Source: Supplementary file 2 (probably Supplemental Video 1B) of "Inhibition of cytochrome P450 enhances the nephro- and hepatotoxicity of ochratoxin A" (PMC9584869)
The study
The authors give mice the food mycotoxin ochratoxin A (OTA), with or without the pan cytochrome P450 inhibitor 1-aminobenzotriazole (ABT), and examine liver and kidney.

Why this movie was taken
To follow OTA in the liver of a living C57BL6N mouse by intravital two-photon imaging. From the file order this is probably the ABT-treated mouse (150 mg/kg by gavage, 2 h before OTA); the file itself has no treatment label, so it could be the vehicle (PBS) control. Blue: auto-fluorescence of OTA, possibly also of its metabolites. Red: TMRE, a mitochondrial dye injected beforehand to show hepatocyte morphology and lobular zonation. Green: cholyl-lysyl-fluorescein (CLF), a bile acid analogue injected about 5 min before the end to locate bile canaliculi. OTA (7.5 mg/kg) is injected into the tail vein within seconds of the start. Single panel; the printed clock runs from 0.0 to 123.2 min. Frame interval not stated. Scale bar 50 µm.

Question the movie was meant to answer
Where in the liver tissue does the OTA-associated blue signal appear after injection, and how does it change over time in each compartment?

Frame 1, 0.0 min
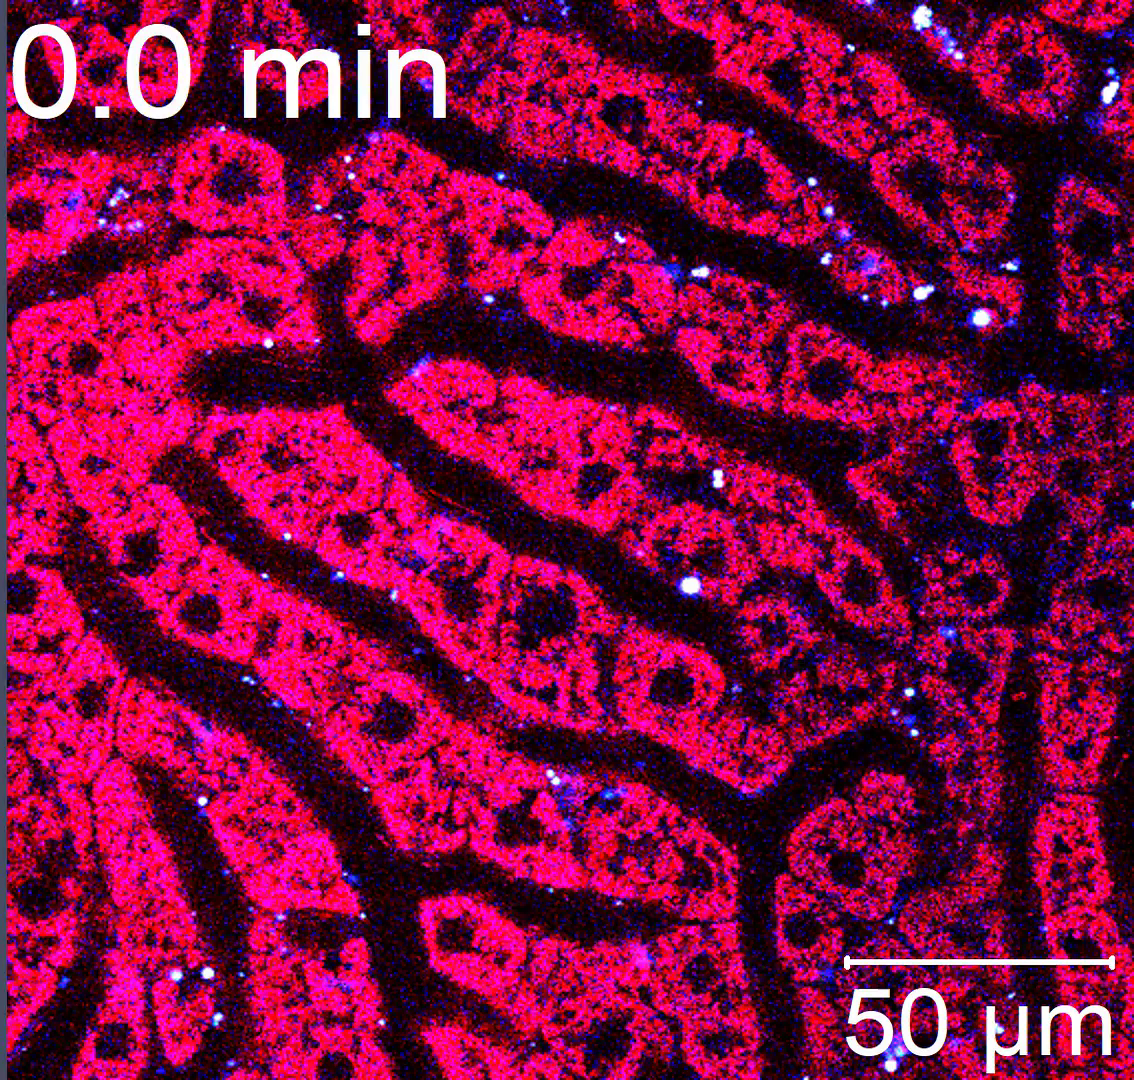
Hepatocytes here form plates one to two cells thick, separated by sinusoids that carry blood from the portal tracts toward the central vein. Each hepatocyte takes up solutes across its sinusoidal face and can secrete them into bile canaliculi, narrow channels sealed between neighbouring cells. OTA is known to travel in blood mostly bound to albumin, and organic anion transporters probably carry it into hepatocytes. The experiment asks how it then passes through blood, cytoplasm and bile. If this mouse received ABT, its P450 metabolism is blocked, but the signal may not separate OTA from its metabolites.

At this moment the liver is essentially at baseline. TMRE fills the hepatocyte cytoplasm and spares the round nuclei, so the mitochondria are polarised, and the sinusoids stay dark, with faint streaks suggesting flowing blood cells. TMRE is stronger in the plates on one side of the field, which fits zonation, with the brighter cells probably nearer the portal side. No OTA wave is visible in the sinusoids yet. The weak blue within cells is probably native NAD(P)H, and the bright puncta, many along sinusoid walls, are probably vitamin A droplets in stellate cells or lipofuscin. Canaliculi are at best thin dark seams, since CLF has not been given.

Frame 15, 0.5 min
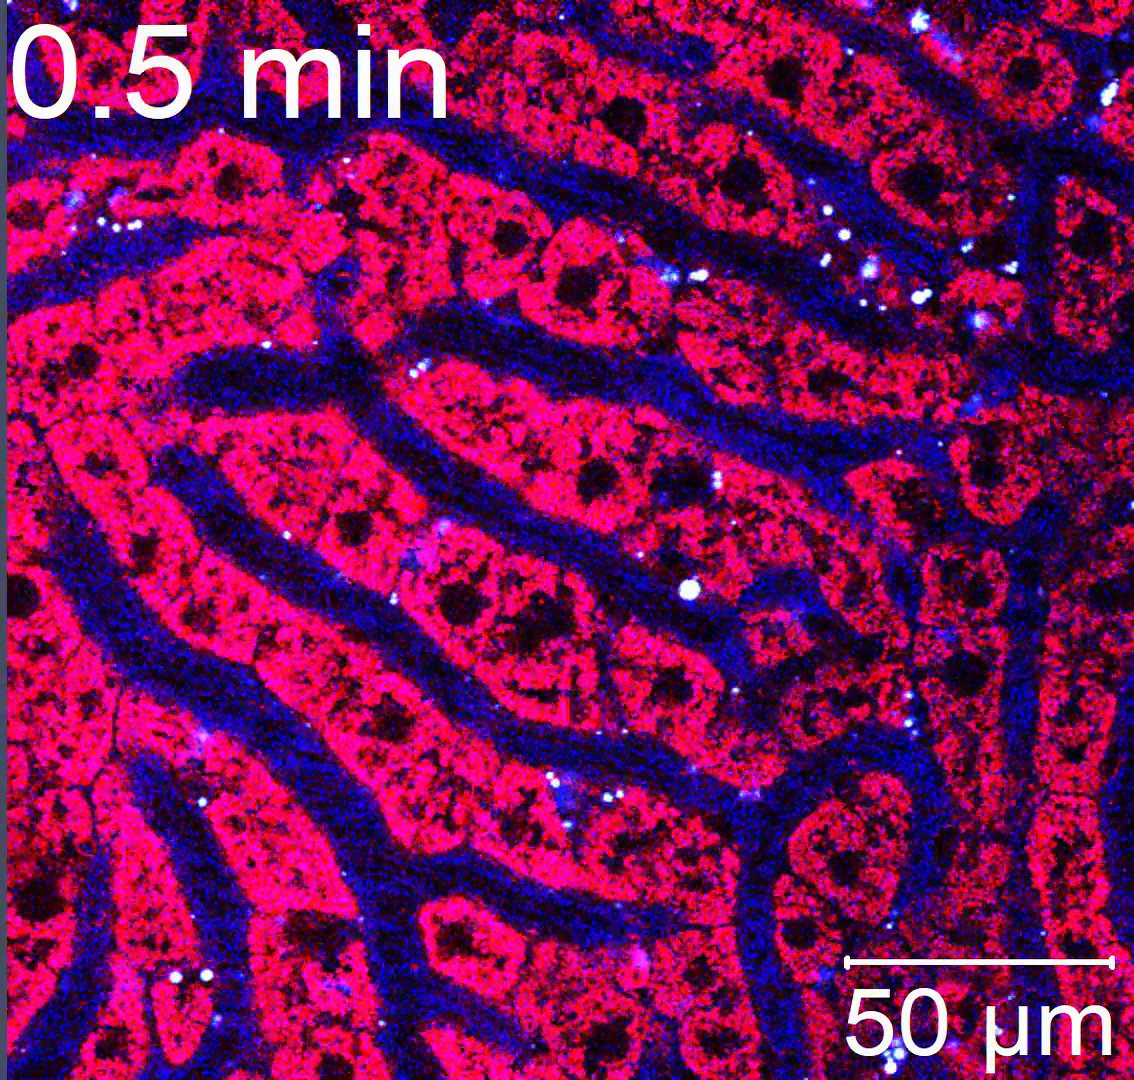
OTA has reached the liver in the blood and is now filling the sinusoids, but the hepatocytes have not yet visibly taken it up. The sinusoids stay at baseline until about 0.3 min; OTA signal appears at about 0.4 min and fills nearly the whole network by 0.5 min. A tail-vein bolus would arrive through the heart and then the hepatic artery and portal vein, probably mostly as OTA bound to albumin. The lumens look mottled, often darker along the middle, as expected if red cells exclude or absorb the signal while OTA-laden plasma runs along the walls and perhaps into the space of Disse.

The wave enters from one side: late in the 0.4 min frames, sinusoids among the TMRE-brightest plates have gained about three times as much OTA signal as those in the dimmer region, and the two even out within seconds. This supports blood flowing from the bright toward the dim plates, as expected if the bright side is periportal; in other mouse livers TMRE is indeed brightest there because portal blood meets those hepatocytes first (PMC5316407). Hepatocyte cytoplasm shows no clear gain, nuclei stay dark, and the canalicular seams remain unfilled, so delivery is outpacing any visible uptake or secretion. TMRE remains strong, with no sign of mitochondrial depolarisation; a slight focus shift explains the altered nuclear profiles.

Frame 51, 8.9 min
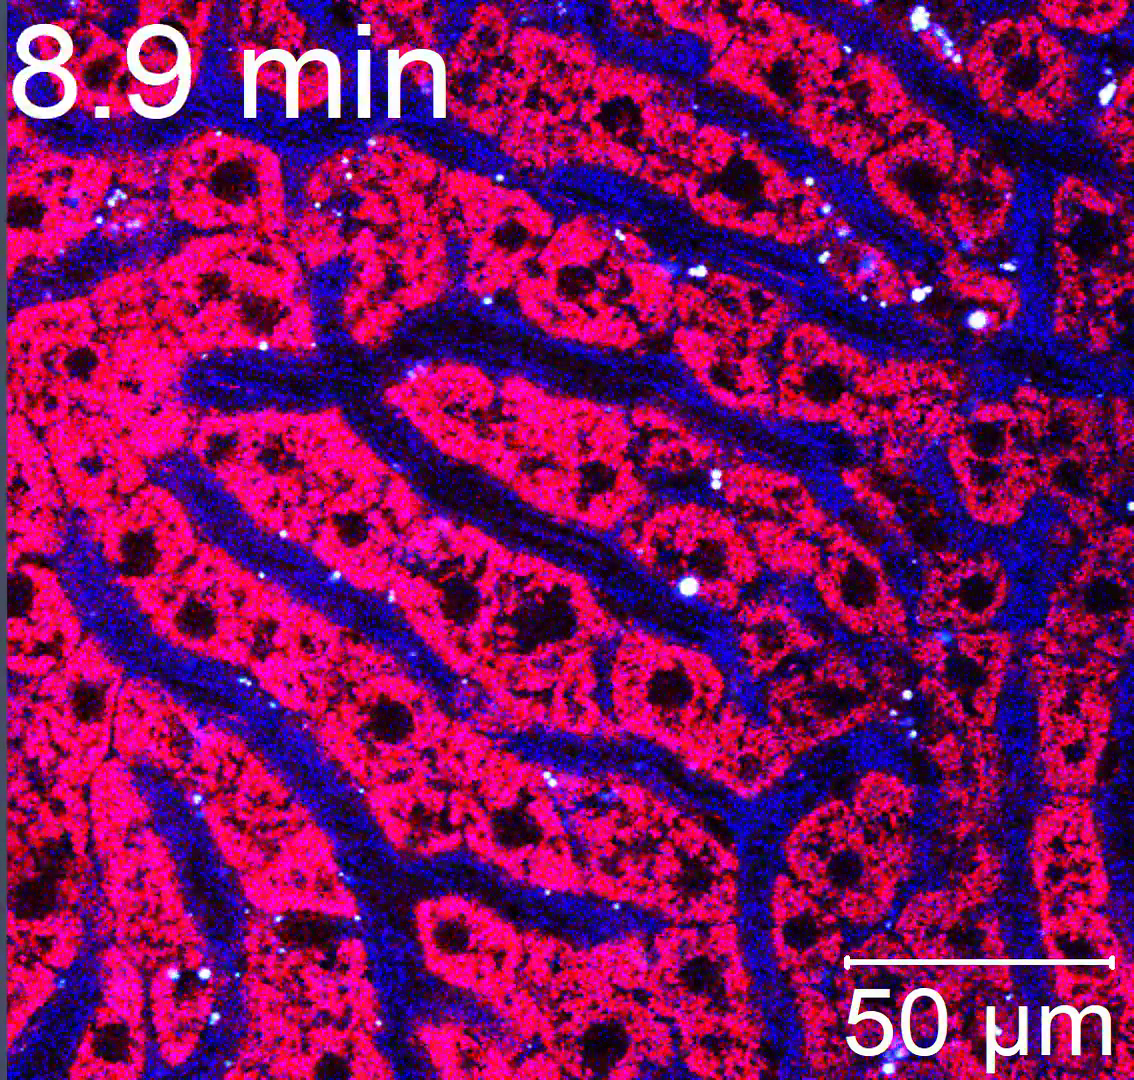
OTA circulates at a near-steady level in the sinusoids, while the hepatocytes begin to take up a trace of it, too slowly to deplete the plasma. The plasma signal peaks at about 0.6 min, settles slightly lower within a few minutes, and then stays level to 8.9 min, unlike a first-pass bolus that washes out. The early dip is probably OTA spreading through the circulation. Tight albumin binding, known for OTA, probably explains the plateau: little free toxin is available for transporters, and plasma acts as a reservoir. In wild-type mice given 5 mg/kg, others saw the same peak and plateau (PMC9525345). Flow continues, with dark, shifting streaks along the lumens where red cells probably travel.

Hepatocyte cytoplasm brightens in the OTA channel by several per cent above its native level, in both TMRE-bright and dimmer plates. The gain continues after plasma has levelled, and it also shows between matching tissue planes with unchanged TMRE, so haze from the sinusoids or depth alone explains it poorly. Slow OTA entry is the likeliest cause; a rise in native NAD(P)H is an alternative. Nuclei remain dark and canalicular seams unfilled, so no biliary concentration is evident. TMRE stays strong, so the mitochondria show no obvious early depolarisation.

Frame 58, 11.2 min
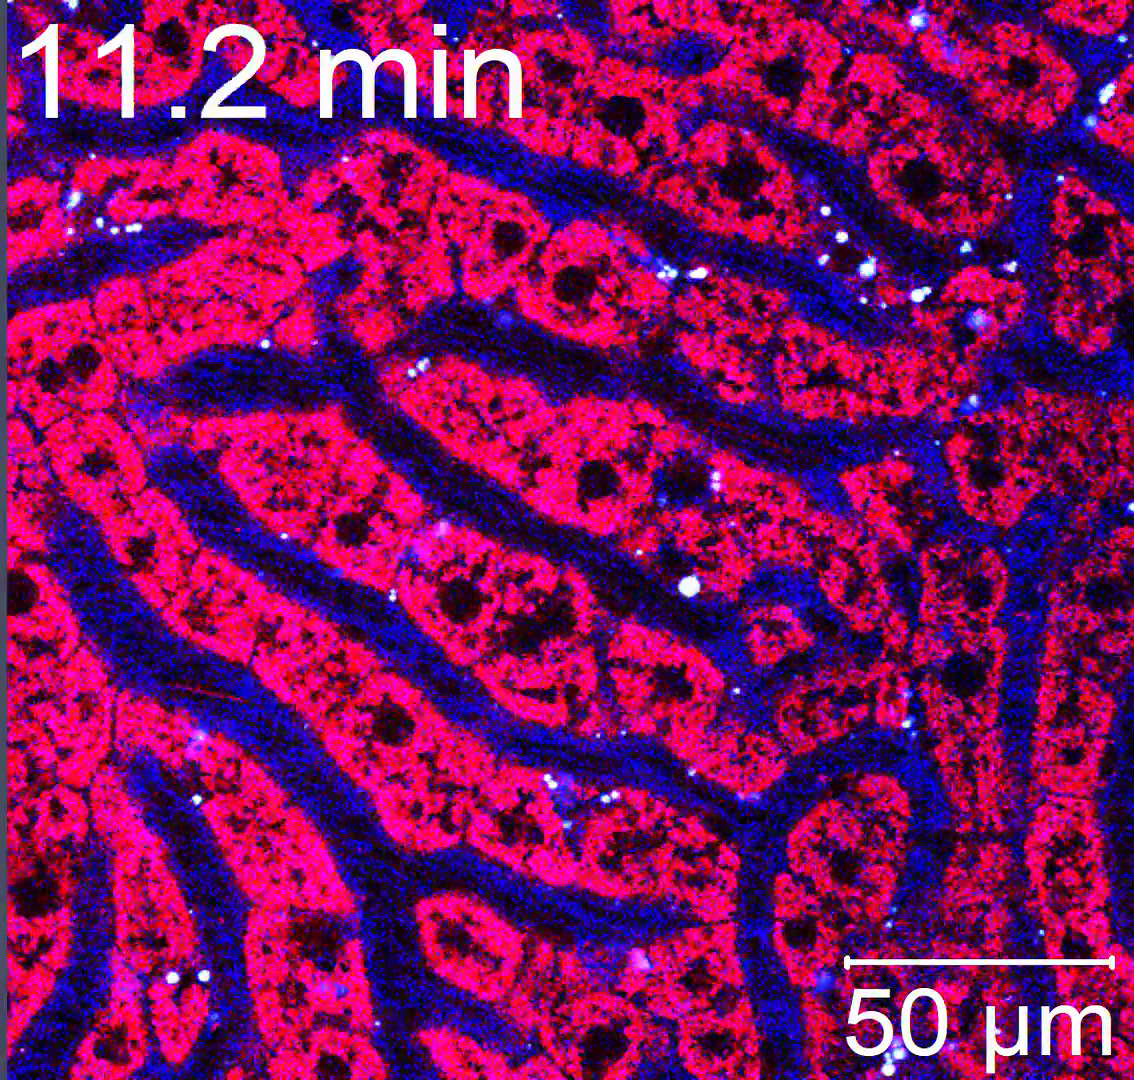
OTA remains mainly in the blood, and the small OTA-channel gain in hepatocytes holds without growing over these two minutes. The sinusoids stay filled throughout. Some lumens look darker at 11.2 min, but breathing or tissue drift has moved the plane, replacing some nuclear profiles with others, so a different depth through the red-cell stream could explain this. The hepatocyte cytoplasm stays several per cent above its native level. Two minutes is too short to tell a finished uptake from a slow one, and entry matched by efflux would look the same.

Thin TMRE-positive streaks appear briefly inside sinusoids, most clearly at 10.9 min. They are probably leukocytes or platelets swept past during the scan, since mature red cells lack mitochondria; they confirm that blood is still flowing. The seams between hepatocytes remain dark, so OTA is not visibly concentrated in bile, and strong TMRE indicates that hepatocyte mitochondria remain polarised.

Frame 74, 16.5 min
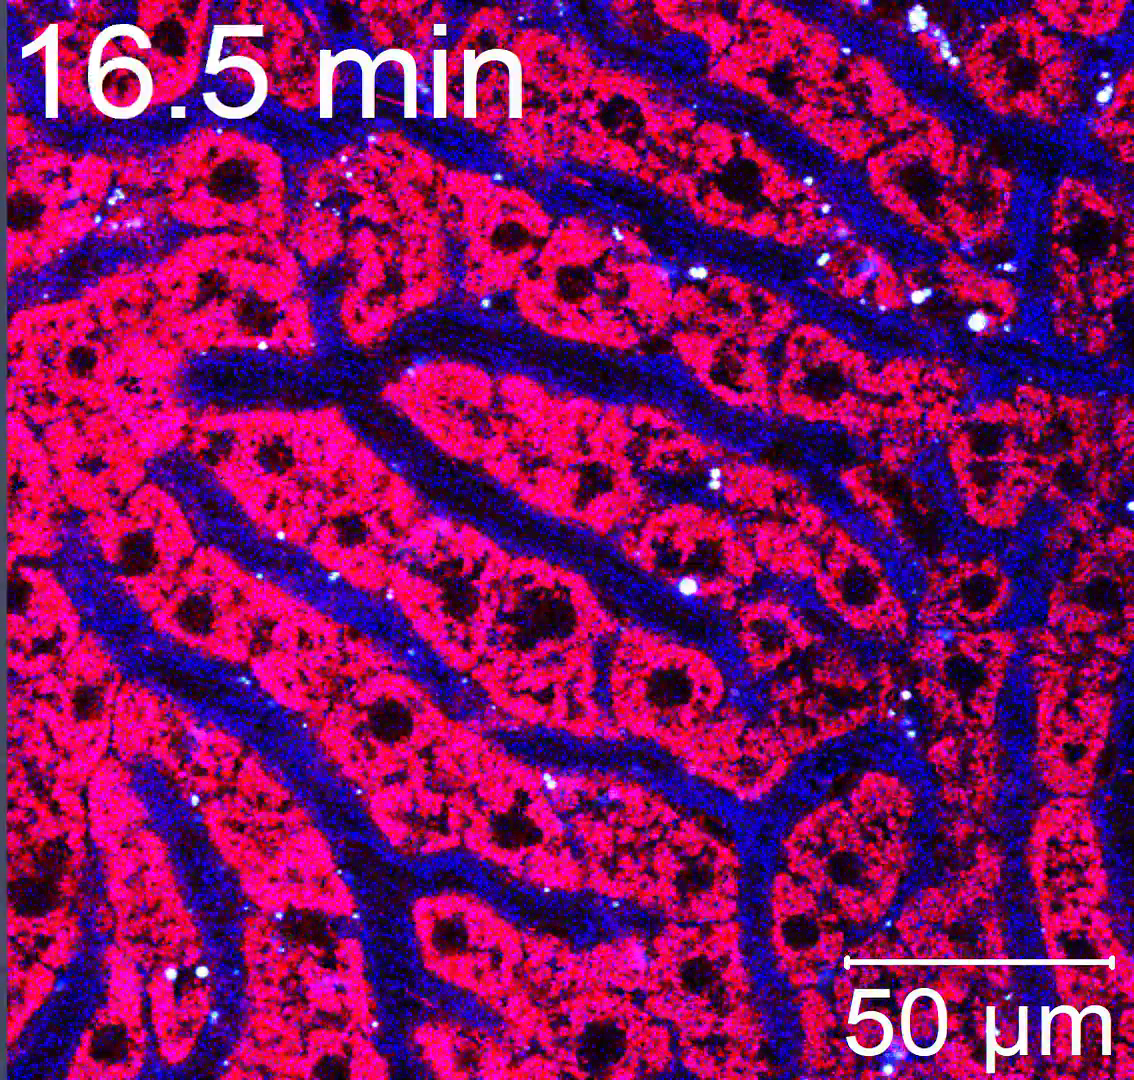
OTA stays mostly in the circulating plasma about a quarter of an hour after injection, while the hepatocytes' small share creeps up. The sinusoids remain filled at a broadly steady level through 16.5 min. Their dark central streaks keep shifting without progressive dimming, so the darker lumens at 11.2 min probably reflected red cells and imaging depth rather than OTA loss. This persistence fits an albumin-bound reservoir, though the movie cannot distinguish bound from free toxin.

Hepatocyte cytoplasm is now about a tenth above its native level in the OTA channel. The plane change at 16.5 min, which exposes different nuclei and narrows several sinusoids, accounts for part of the newest tint, but the trend has built over minutes and appears in matching planes with steady TMRE. Slow uptake therefore fits best, with a change in native fluorescence not excluded. Nuclei stay dark, and the thin seams between hepatocytes show no OTA concentration, leaving biliary accumulation undetected. The hepatocytes retain strong TMRE and their zonal difference, so there is still no sign of widespread mitochondrial depolarisation.

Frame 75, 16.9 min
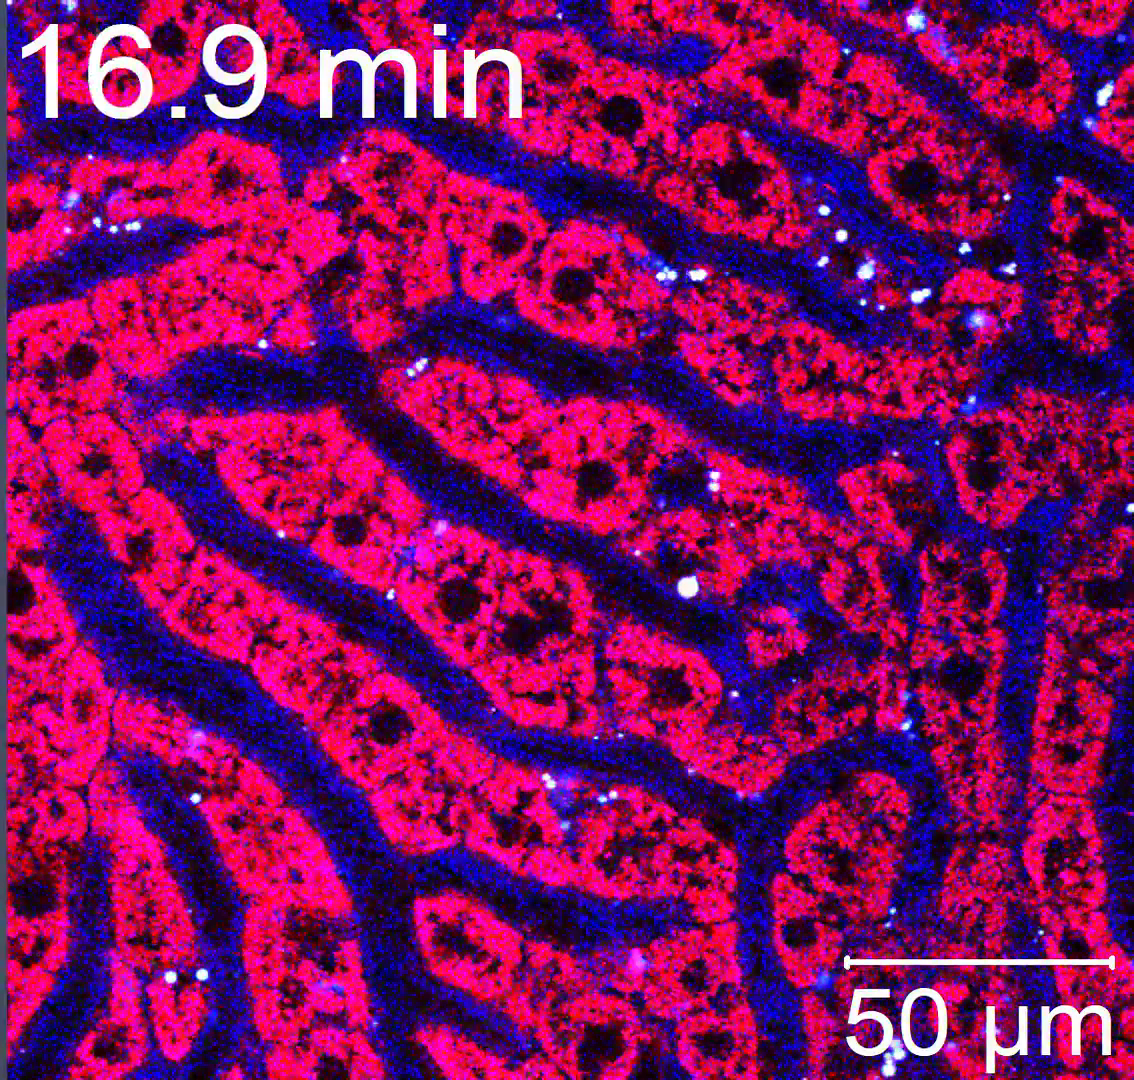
OTA has not visibly moved between compartments in these 0.4 min; the tissue has moved through the imaging plane instead, probably with breathing or slow drift. Several hepatocyte nuclei are replaced by other profiles, some sinusoids widen or extend, and new groups of bright puncta appear beside them, too fast and too widespread for remodelling. These puncta are probably stellate-cell vitamin A droplets or lipofuscin coming into focus, not new OTA deposits.

The cytoplasm of the TMRE-bright hepatocytes looks slightly less OTA-tinted than at 16.5 min, but TMRE dips a little with it, so this step is depth rather than export. It remains above the native level, and the slow gain of the past minutes therefore stands. Sinusoidal plasma remains OTA-positive, and the darker lumen centres fit a cut through the red-cell stream better than sudden clearance. Thin seams between hepatocytes stay dark, so OTA is still not visibly concentrated in bile. TMRE persists throughout the plates, giving no sign of general mitochondrial depolarisation.

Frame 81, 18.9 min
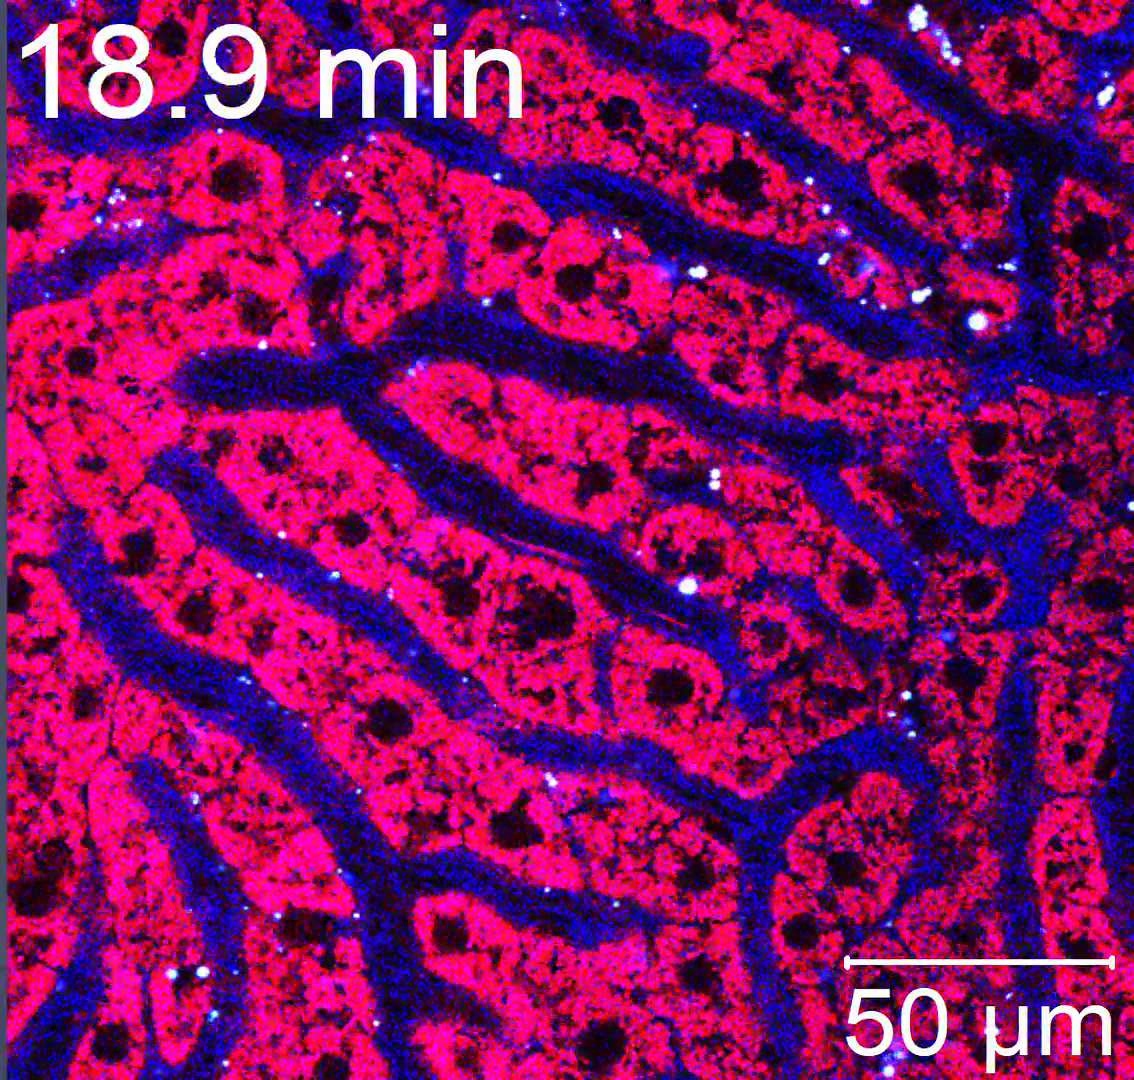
OTA stays mainly in the circulating plasma, with a small, lasting share in the hepatocytes and none visibly concentrated in bile. The tissue holds nearly still until 18.2 min, with the sinusoids OTA-filled and no downward trend. Between 18.2 and 18.5 min the plane shifts: new hepatocyte nuclei appear, some sinusoids narrow and others open in the TMRE-dimmer region, too abruptly for cells to have remodelled.

The TMRE-bright hepatocytes look slightly richer in OTA by 18.9 min, after that shift. Depth explains the step, but their cytoplasm has stayed about a tenth above its native level through shifts in both directions, which favours slow uptake beneath the fluctuations. The dimmer plates show a comparable rise, though part of theirs comes with a rise in TMRE. Thin TMRE-positive streaks come and go inside several sinusoids, including at 17.2 and 18.9 min. They are probably leukocytes or platelets carried past, so perfusion continues. Recognisable seams between hepatocytes stay dark, and strong TMRE shows that the mitochondria remain polarised.

